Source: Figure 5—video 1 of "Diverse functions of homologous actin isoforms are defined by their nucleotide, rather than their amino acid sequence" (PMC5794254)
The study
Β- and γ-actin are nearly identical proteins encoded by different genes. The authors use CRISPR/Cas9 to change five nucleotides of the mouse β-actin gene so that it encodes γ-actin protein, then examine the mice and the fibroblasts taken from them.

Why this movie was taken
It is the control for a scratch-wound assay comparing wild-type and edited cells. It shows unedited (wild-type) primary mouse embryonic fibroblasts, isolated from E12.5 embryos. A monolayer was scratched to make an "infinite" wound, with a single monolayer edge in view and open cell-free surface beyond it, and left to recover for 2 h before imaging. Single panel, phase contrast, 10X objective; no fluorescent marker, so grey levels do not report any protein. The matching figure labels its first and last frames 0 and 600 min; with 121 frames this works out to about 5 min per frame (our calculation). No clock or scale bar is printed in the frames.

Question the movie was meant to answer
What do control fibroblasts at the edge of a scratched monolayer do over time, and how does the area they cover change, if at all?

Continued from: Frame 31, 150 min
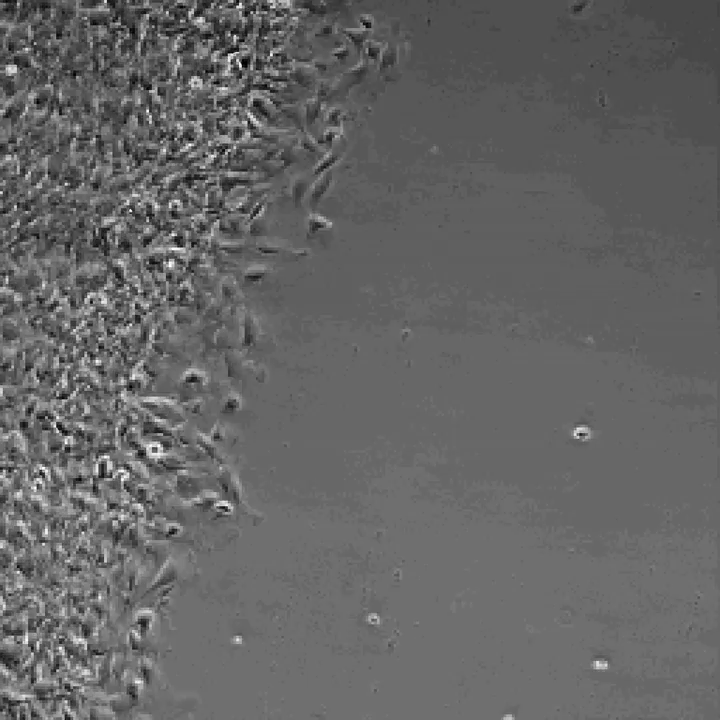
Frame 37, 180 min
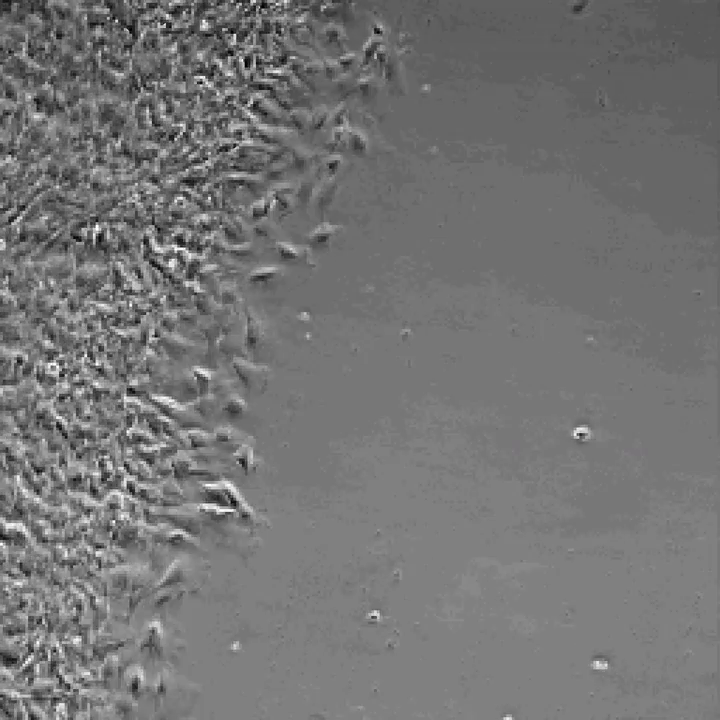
Edge fibroblasts are now bringing their bodies up behind their protrusions. Below the spindle-shaped cells, the long thin process stays extended through 165 min. From 170 min a compact body occupies its outer part while the strand behind it shortens and fades, so the rear has probably released as actomyosin pulled the cell forward. This favours the cell trailing a long tail over my swollen-tip reading at 135 min.

Near the tapered cell, whose tip barely moves, another body shifts stepwise outward and forms a compact, triangular edge cell by 175 min. Covered area grows cell by cell, while most settled bodies stay fixed.

The fibroblast that became compact at 145 min elongates again from about 170 min without dividing, and ends slightly farther out as a distinct wedge; its rounding was therefore probably contraction during crawling. A second rounded cell just below, present since 135 min, widens at 160 min and blends into its neighbours by 165 to 170 min, with no clear daughters. At the tapered cell's base, a rounded cell gives way to two adjacent bright bodies by 165 to 170 min, then two elongated profiles at 180 min. Division is plausible, but one cell respreading beside a neighbour is too. The deeper pair stays paired until about 160 min before its rims fade, which fits flattening daughters, though the crowd hides their fate.

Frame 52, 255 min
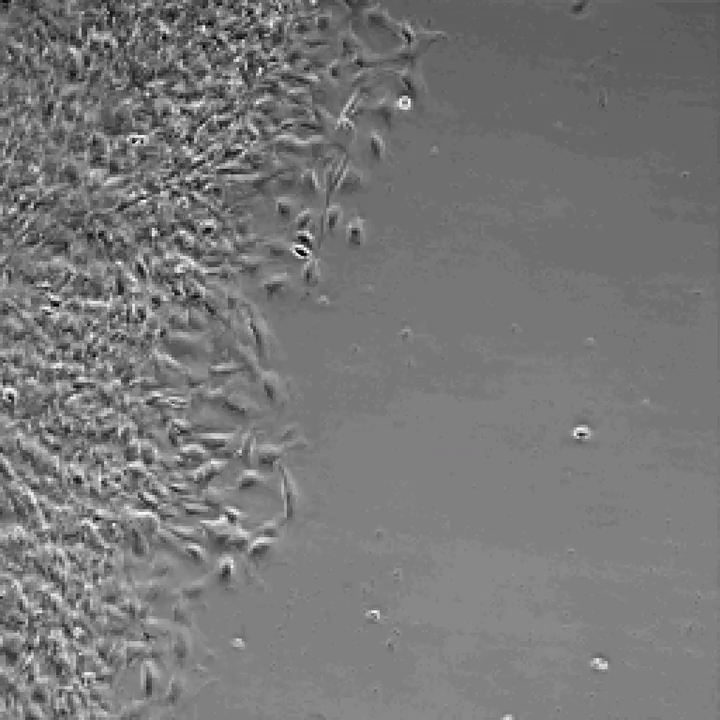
The edge fibroblasts have gained ground along most of the margin over these 75 minutes, about two rounded-cell diameters on average, while the settled bodies farther out in the gap stay fixed. Occupied ground rises from about 40% to 44% of the field, continuing the advance that began at the start. The gain is still uneven: in the upper margin, cells separate into a loose network joined by thin processes, and one sends a sharp process farther into the gap. Thin, flat areas widen behind the leaders, so advance probably comes from crawling and spreading more than from new cells.

At the tapered cell's outer end, a compact body seen at 220 min lengthens by 240 min into a slender arc along the margin. Adhesions at its two ends, with contractile tension between them, could produce that shape. The smooth area behind it may be thin lamella or bare substrate, so its contribution to covered area is uncertain.

Within the mid-sheet, a rounded cell holds its place from 215 to 230 min, becomes two-lobed by 235 min, then lies as two adjacent elongated profiles. This is the strongest division candidate yet. At the upper edge, an elongated cell rounds within five minutes, between 230 and 235 min, and stays rounded and undivided to 255 min, as a cell entering mitosis would.

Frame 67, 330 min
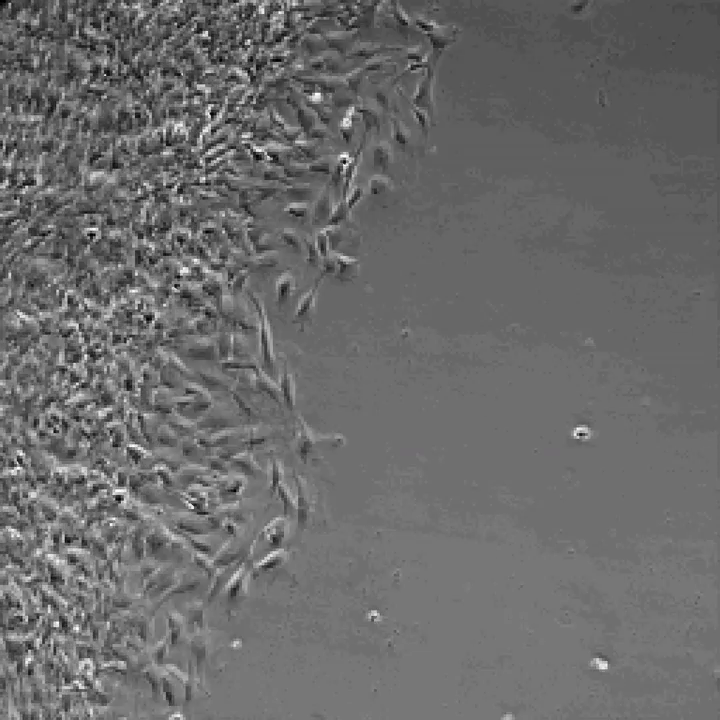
The edge fibroblasts keep advancing, and followers fill the loose network behind them, so covered ground grows both outward and between leaders. Midway along the margin, one cell shows a full crawling cycle. Its faint, forked process already reaches into the gap at 255 to 270 min; the body compacts and moves up behind it by 280 min; then the process extends again, step by step, to 330 min. Protrusion and translocation therefore alternate, with protrusion leading. Elongated cells line the margin on either side, perhaps aligned by tension between them. The slender arc moves only slightly outward, while another cell crawls up from the lower margin at 290 to 300 min and lies as a spindle in the smooth area behind it; followers are occupying that ground.

Two edge cells now give convincing division sequences. The upper-edge cell, rounded since 235 min, becomes a doublet at 265 to 270 min and two separate bodies by 280 min, which move apart and flatten. By the tapered processes, a bright oval cell becomes two small rounded bodies at 265 min while its neighbour remains visible as a third, so the neighbour is not one of the pair. Division may add cells, but the outward gain still looks mainly migratory. Newly rounded cells in the upper network remain unresolved.

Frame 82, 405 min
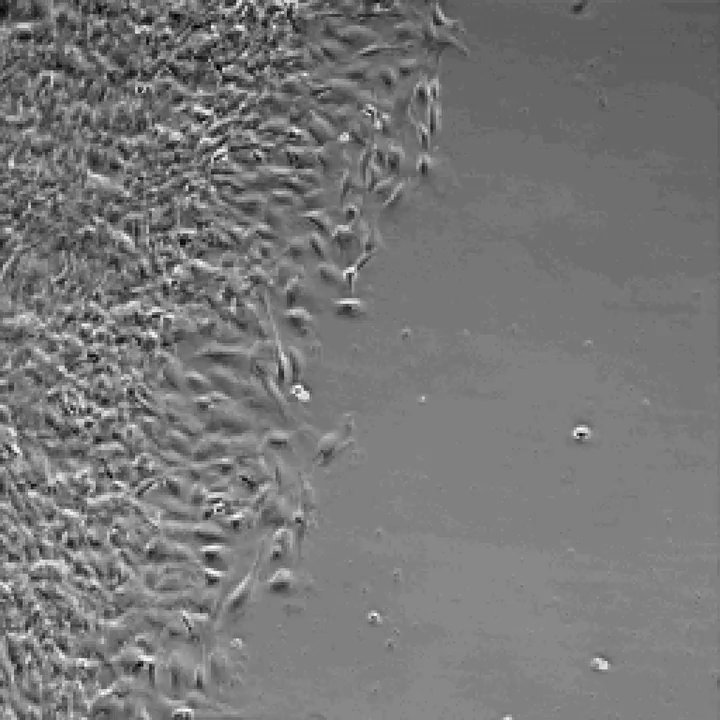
The edge fibroblasts continue their uneven advance, while followers close the spaces in the loose network behind them. Midway along the margin, the cell with the fine process splits its tip into two prongs by 360 min, and these splay apart through 405 min. Its body follows more slowly, moving outward by a little over one rounded-cell diameter between 330 and 405 min. It has probably been pulled toward adhesions at the prongs, while a forked front suggests that no single protrusion has won. Settled bodies in the gap stay fixed, so this is real movement.

Division has further support. In the loose zone behind the lower margin, a cell is clearly rounded from 365 to 380 min, widens at 385 to 390 min and becomes a small doublet by 405 min. At the end of the slender margin spindles, a cell compacts at 385 min, is round from 390 to 400 min and is paired by 405 min. Both sequences fit mitotic rounding and cytokinesis, but neither pair has flattened yet, so fragmentation remains possible. New cells could help fill the network, whereas the outward gain still looks driven mainly by crawling.

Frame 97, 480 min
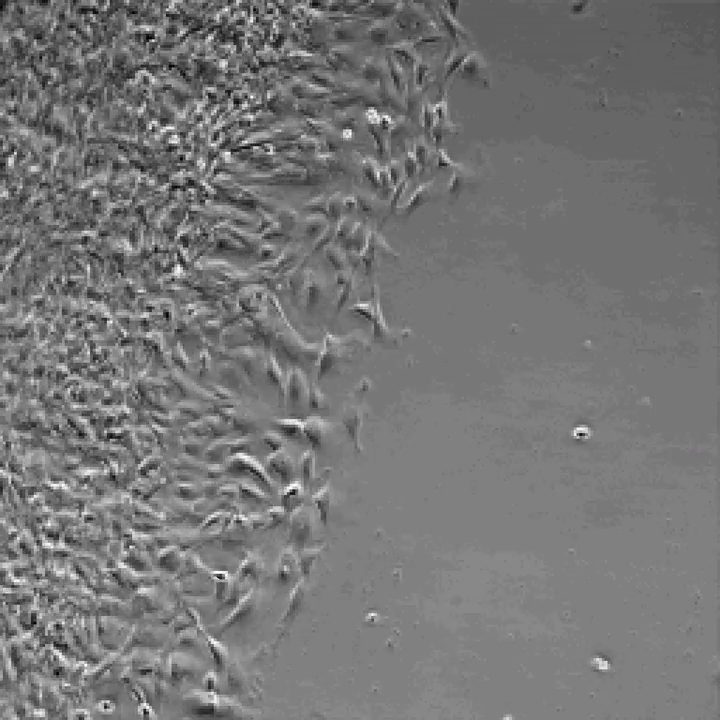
The edge fibroblasts keep crawling outward, fastest as individuals. The cell with splayed processes shifts steadily into the gap and narrows along the margin. A fine, straight strand still ties it to a follower through 475 min and is barely traceable at 480 min, so its contact with the sheet thins to a thread and is only now being lost; mesenchymal cells can do this because their junctions are weak. Above it, a follower becomes compact at 440 min, then by 455 min has pointed processes farther out, consistent with alternating body contraction and renewed protrusion. The upper front also gains ground, while settled bodies in the gap stay fixed.

The doublet behind the lower margin persists as two adjacent elongated profiles from about 430 min, losing its bright rims as it flattens. Surviving, spreading daughters make division more likely than fragmentation. The margin doublet also loses its brightness by 420 min, but only one respread cell can be followed clearly, so division there is less certain. In the upper network, one small, bright, rounded cell has stayed undivided throughout, which makes a dying or loose cell likelier than mitosis.

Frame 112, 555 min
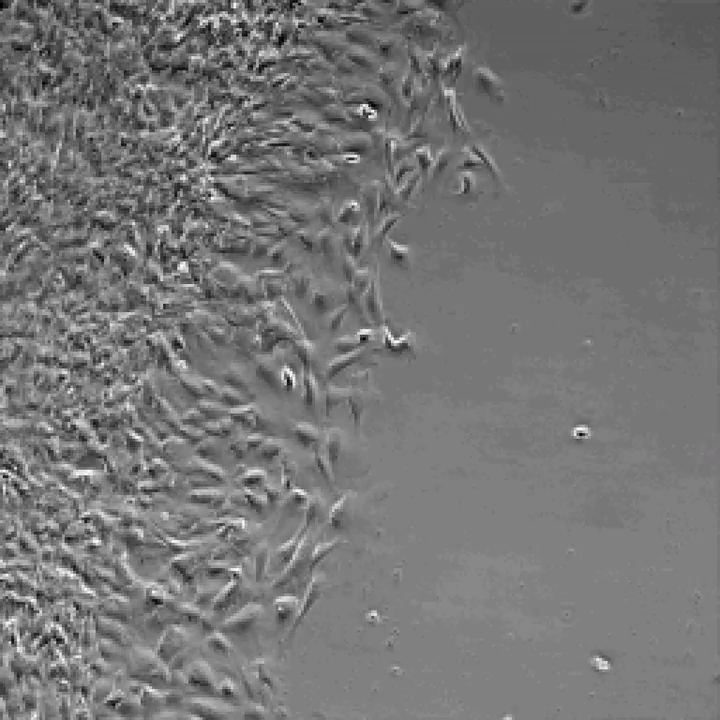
The edge fibroblasts keep advancing unevenly, and followers are catching up with the earliest leaver. The narrow cell at the front barely moves once its strand to the sheet is lost, while processes from behind now reach beside it. Its isolation was brief, probably because it stalled with no strong net pull in one direction. Above it, a cell bunches into a compact, bright-edged body farther out, with a fine strand behind it, consistent with contraction after protrusion. From about 495 min, another cell noses into the concave stretch above. The upper front sends spindles farther into the gap, and its topmost cell now stands apart. Settled bodies stay fixed.

Division is now well supported in three cells. Behind the mid margin, an elongated cell rounds by 515 min, forms a doublet from 520 min and lies as two elongated profiles at 540 min. In the upper network, an oval cell at 490 to 500 min becomes two-lobed at 505 min, then two bodies end to end that separate by 520 min. Deep in the lower sheet, a cell rounds from 520 to 535 min, becomes two equal bodies at 540 min and loses its bright rims by 550 to 555 min. Equal halves that then flatten suit cytokinesis better than fragmentation, and they show that cells divide in the packed sheet as well as near the edge. The long-lasting bright cell in the upper network remains, still favouring a dying or loose cell.

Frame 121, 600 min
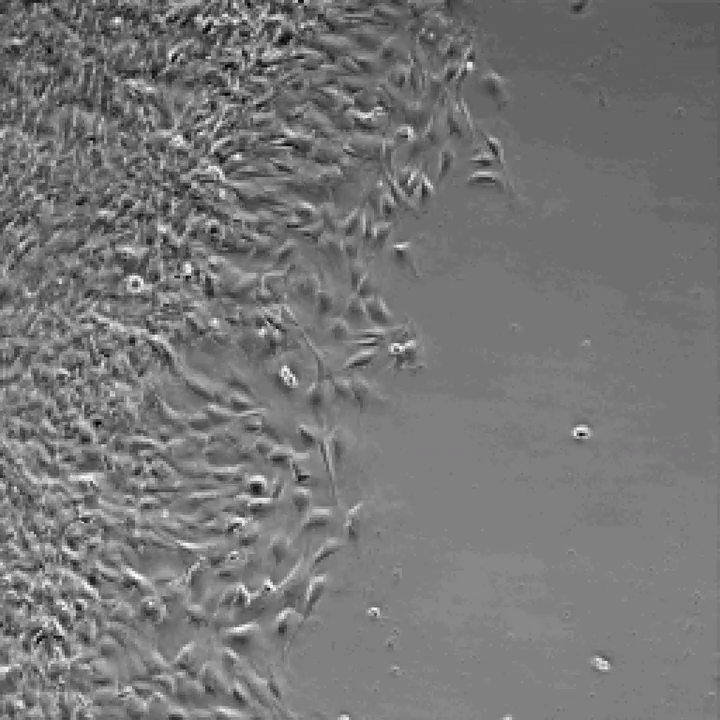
The edge fibroblasts end the recording still crawling: an upper spindle's tip reaches farther into the gap, and the cell in the concave stretch sends out a fine process. The narrow early leaver, drawn out along the margin at 555 min, pulls in its long tail within five minutes and is a compact body by 560 to 575 min. That speed fits sudden adhesion release and elastic or actomyosin recoil. Settled bodies stay fixed.

Behind the mid margin, an oval bright cell is round by 560 min and is a doublet from 580 to 600 min. This order and speed fit mitotic rounding and cytokinesis, although the probable daughters have not yet flattened. Deep in the sheet, another cell rounds by 570 to 575 min, forms a doublet at 580 min and loses its rims soon after, a similar but shorter sequence. The compact edge cell, V-shaped through 585 min, rounds from 590 min into a dark-centred body that keeps one bright arm, so it may be entering mitosis; no split is clear. One further cell, rounded from 580 min, stays undivided. The long-lasting bright upper cell loses its rounded form, so respreading or break-up is possible.

Across 600 min, these control cells raise their covered ground from about 32% to 56% of the field, unevenly and mainly by individual crawling and spreading; division probably helps followers fill in behind. About two thirds of the original gap remains open.

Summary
These wild-type fibroblasts form a crowded mesenchymal sheet with weak cell-cell attachments. Edge cells crawl outward mainly as individuals, probably by actin protrusion, adhesion and actomyosin pulling, although none of these molecules is labelled. The advance starts at once: thin lamellae and the upper front move out from 0 min, too slowly to show in a five-minute step. Around 70 min a lamella leads and its body follows, and from about 170 min a trailing strand shortens as a body moves forward. By 255 min most of the margin has advanced, with cells linked in a loose network, and followers then fill the spaces behind. Division sequences are suggestive at 120 and 150 min and convincing from 215 to 280 min onward; in cells followed throughout, rounding usually precedes the doublet by about 15 to 30 min. At 600 min cells are still crawling and the gap remains open.

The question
The movie answers it clearly for these control cells. They spread, crawl unevenly into the gap, occasionally separate from and rejoin followers, and are filled in behind. Occupied ground rises steadily from about 32% of the field at 0 min to 44% at 255 min and 56% at 600 min, a gain of about three quarters, with the front moving out by some twelve rounded-cell diameters. Settled bodies in the gap stay nearly fixed, so field drift does not explain this. The figures are approximate, because thin lamellae are faint and the network contains spaces. The contribution of division is only partly answered. One field of edited cells from the same study goes from about 47% to 69%, a similar gain in field area, but one field of each cannot settle whether they differ or what either actin isoform does.

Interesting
1. Movement spreads backward into the sheet. In the first two hours only the outermost cells drift outward; by 375 to 600 min cells roughly ten rounded-cell diameters behind the edge do so, while the deepest cells stay still. The loose band between edge and packed cells roughly doubles in width by 240 min, and the packed texture also extends outward. Decompression and pulling by leaders could both contribute; in expanding epithelial monolayers, advancing cells pull on followers and density falls toward the front [PMC5990758]. Confidence is moderate for the pattern, low for the cause. Nuclear tracking with cell-area measurements, with and without blocked proliferation, would separate the contributions.

2. Convincing divisions occur in the loose band and also within the packed sheet. Lower crowding might favour cell-cycle entry, but divisions are easier to see in the band, and scratching could have synchronised cells. Confidence in an edge bias is low. A FUCCI reporter or EdU labelling, mapped against local density and distance from the edge, would test it.

3. Slender cells repeatedly lie along the margin, as at 255 and 600 min, instead of pointing into the gap. Tension between neighbouring adhesions might align them; contact guidance or stalled polarity could too. Confidence is moderate for the alignment, low for tension. Traction-force imaging, laser cutting and myosin inhibition would distinguish these.

